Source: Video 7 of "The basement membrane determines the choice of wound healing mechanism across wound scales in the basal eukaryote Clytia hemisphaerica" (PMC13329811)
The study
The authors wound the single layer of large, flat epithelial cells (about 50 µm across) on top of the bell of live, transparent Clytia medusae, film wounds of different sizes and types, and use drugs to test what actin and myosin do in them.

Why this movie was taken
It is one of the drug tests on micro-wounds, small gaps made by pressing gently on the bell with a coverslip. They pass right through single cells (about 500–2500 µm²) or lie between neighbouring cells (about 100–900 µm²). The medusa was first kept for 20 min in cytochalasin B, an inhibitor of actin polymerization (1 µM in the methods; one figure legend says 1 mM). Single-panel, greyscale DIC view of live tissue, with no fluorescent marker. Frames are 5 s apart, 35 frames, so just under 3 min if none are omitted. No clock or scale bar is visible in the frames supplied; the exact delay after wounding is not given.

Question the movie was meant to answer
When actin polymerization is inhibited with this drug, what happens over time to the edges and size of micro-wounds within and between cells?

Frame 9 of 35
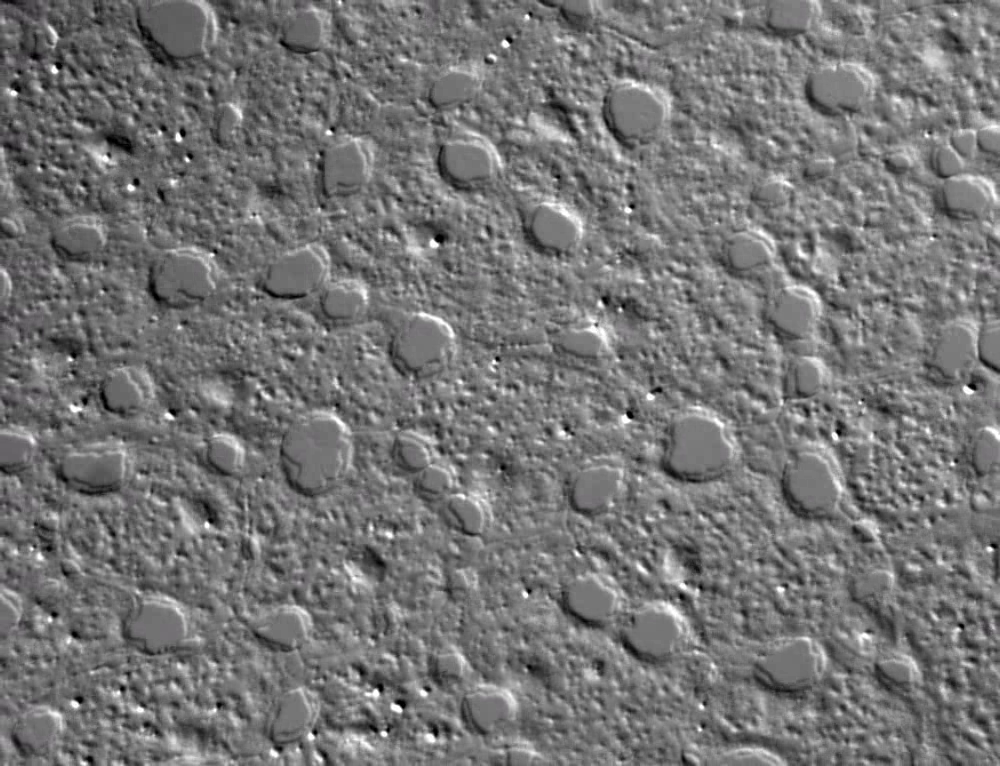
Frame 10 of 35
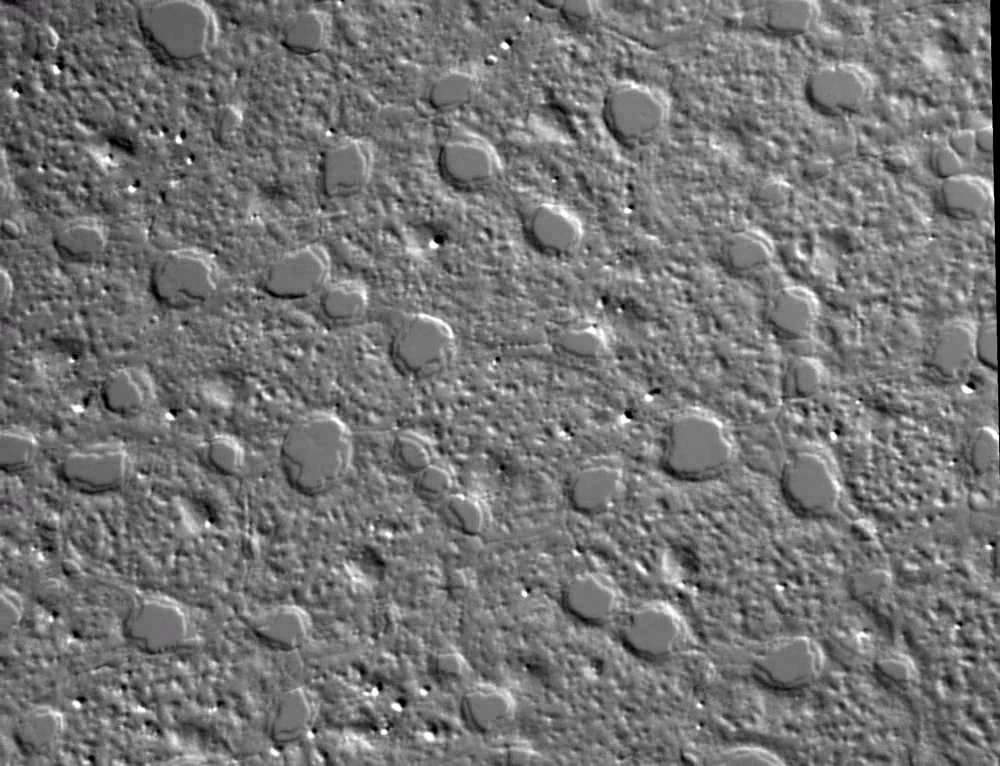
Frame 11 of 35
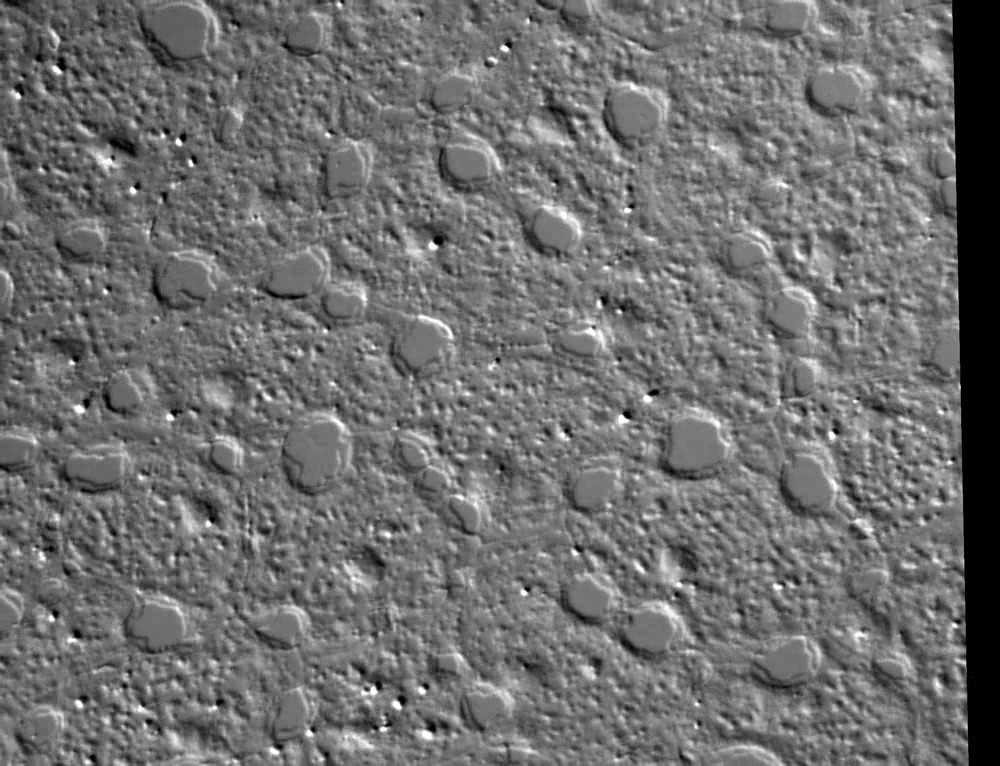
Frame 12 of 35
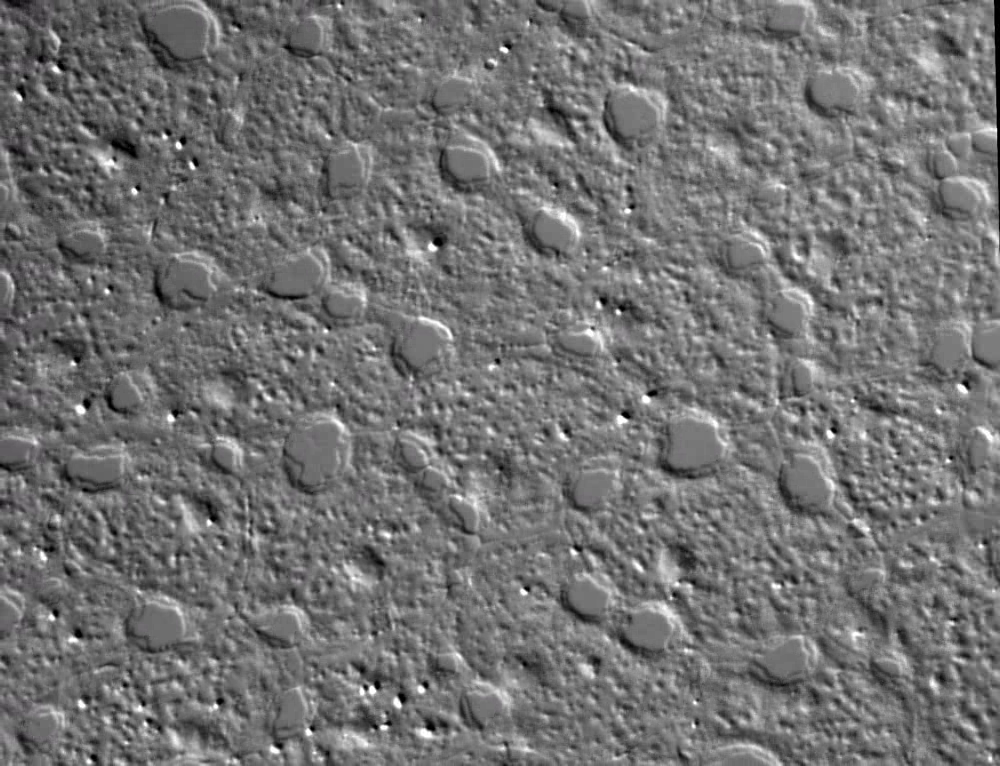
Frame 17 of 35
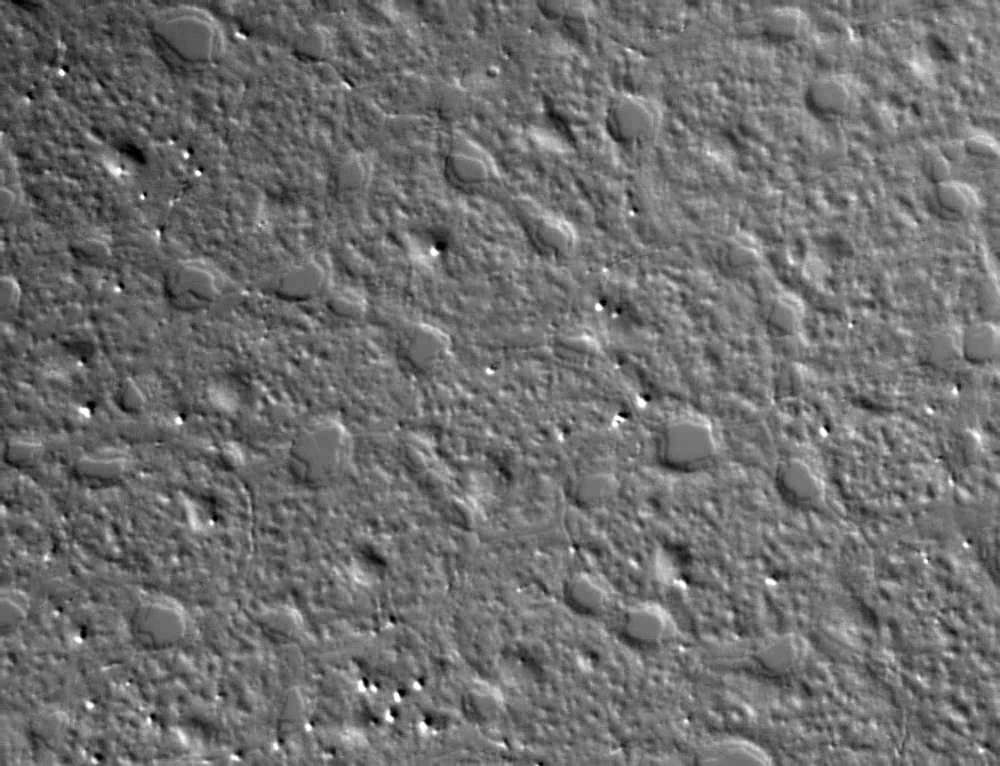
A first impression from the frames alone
Puckers form after the floor is gone, site by site, roughly in closure order. Seen: the small gaps on the upper border lose their floor by about frames 9-13, but pits and a crease there first show clearly at frame 20. The lowest gap in the border row is nearly closed by about frames 17-20 and has a pit by about 23-27. The middle gap of the row closes near 22 and becomes a bright pit only around 30-32. The gap above closes near 25-27 and puckers at about 33-35. Inference: covering and gathering look like separate steps, with a delay of some tens of seconds set locally at each site. Contact between edges may start contraction of the new seam even in cytochalasin B, rather than one contraction shared by the whole sheet. Soft focus in frames 13-19 limits onset times for the earliest sites.

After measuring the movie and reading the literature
Healed gaps pucker about a minute after closing
In one film of jellyfish skin treated with an actin drug, 37 of 39 tiny gaps first disappeared and then, usually about a minute later, gathered into a pucker, while the tissue around them drew in without any measured speed-up, so contact need not have switched on a second step; the cause is untested.

What could not be tested comes first: this movie has no actin or myosin label, so the force behind the puckers is unknown, and the timing relation was not reproduced by measurement in any of the four other movies opened.

The observation itself is real. In cytochalasin B, gaps lose their smooth floor and later gather into a bright-and-dark pucker. Of 39 tracked gaps, 37 puckered before the film ended, or 32 at a stricter threshold. None crossed threshold before its floor was lost, even when searched from frame 1; among 80 cytoplasm patches only 4 rose in the same way. The median delay was about a minute, and gaps that closed earlier puckered earlier (rho 0.78), also without closures in soft-focus frames. The order is rough: slope 0.39–0.57, gap size explains much of it, and the reader's upper-border gaps puckered at frames 22, 29 and not at all.

The interpretation holds only in part. If contact switched on contraction, nearby tissue should move inward faster afterwards. On average it does not: corrected for ordinary cytoplasm strain, ring shrinkage is unchanged at closure (p=0.77 and 0.20) and slows at puckering, even 16 px from the seam (0 of 26 sites faster). Against my reading, 7 or 13 of 30 sites, depending on the window, did speed up at closure. Inward movement accounts for about 90% of gap area by floor loss and overshoots to -29% by puckering, while the field loses a fifth of its area. I infer that one continuous convergence shuts each gap and then folds its seam. But the overshoot at puckering varies widely, and closure time predicts puckering better than this geometry does, so a local trigger is not excluded.

Other movies are mixed. High latrunculin A: no sheet shrinkage (0.993), 2 of 23 crossings. Blebbistatin: 11% shrinkage and ridges at 18 of 29 sites, not significantly in closure order. Low latrunculin A: 13% shrinkage by frame 31 but 1 of 24 crossings, despite pits visible by eye. Untreated tissue was judged by eye.

The sequence is known. The group's 2017 paper describes puckers after a Clytia wound has closed, and the source paper describes contact then contraction. Its cytochalasin B panels, 2C and 4G, are too sparse in time to show the order. What remains new is modest: a gap-by-gap delay under this drug, without measured acceleration on average, in one movie.

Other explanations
(a) Contact or loss of exposed floor starts a new seam contraction (the reader's view; close to the paper's trigger model). For: onset follows closure, modestly beyond size; a minority of sites speed up at closure after correction (7 or 13 of 30). Against: no significant speed-up on average at closure, and slowing at onset even 16 px from the seam. Force inside that radius, or stiffening without movement, is untested. About 20%.
(b) Local actomyosin rings contract continuously and finish as knots, the paper's reading for this drug. For: actin rings in cytochalasin B (Figure S2 legend); rings shrink faster than ordinary cytoplasm. It can be the motor of the best explanation; this movie cannot separate ring pull from sheet recoil.
(c) Focus or contrast. Against: normalised relief, 4 of 80 patches newly over 12 against 37 of 39 gaps, and the order survives removing soft-focus closures. About 5%.
(d) One common moment for the sheet. Against: permutation test. For a partial version: slope 0.39–0.57, well below 1.
(e) Gap size alone sets both times. Closure time keeps a partial correlation of only 0.23–0.38, so not excluded.

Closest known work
Nearest: PMC5735930 (opened in passages). Same: in Clytia, untreated wounds close, puckers mark contraction along the closed seam, and areas that contracted first relaxed first. Differs: larger wounds, no cytochalasin and no per-gap delays in the passages read. PMC13329811 (source, opened): same close-then-contract sequence in untreated micro-wounds, with a trigger model. What is left as new: the gap-by-gap delay in cytochalasin B and inward movement that does not accelerate at closure or puckering, in one movie. PMC4309897, PMC4510701 and PMC9187723: abstracts seen in search only.

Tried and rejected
Untracked relief measure: saturated and drifted; replaced. Ring strain uncorrected for cytoplasm: overstated convergence; redone. Spatial clustering of onset residuals: none (p=0.68, 20 pairs). Fixed strain threshold: not supported. Multi-movie run timed out without output, cut down. S8 detector weak, so 1 of 24 is not read as absence. S5's 10 'floor lost' sites are probably detector drop-outs (wounds open by eye). S6 lost 14 sites in tracking. Thin flanges inside rims seen, not measured. Tight rings track texture that is itself changing, so they are supporting evidence only.

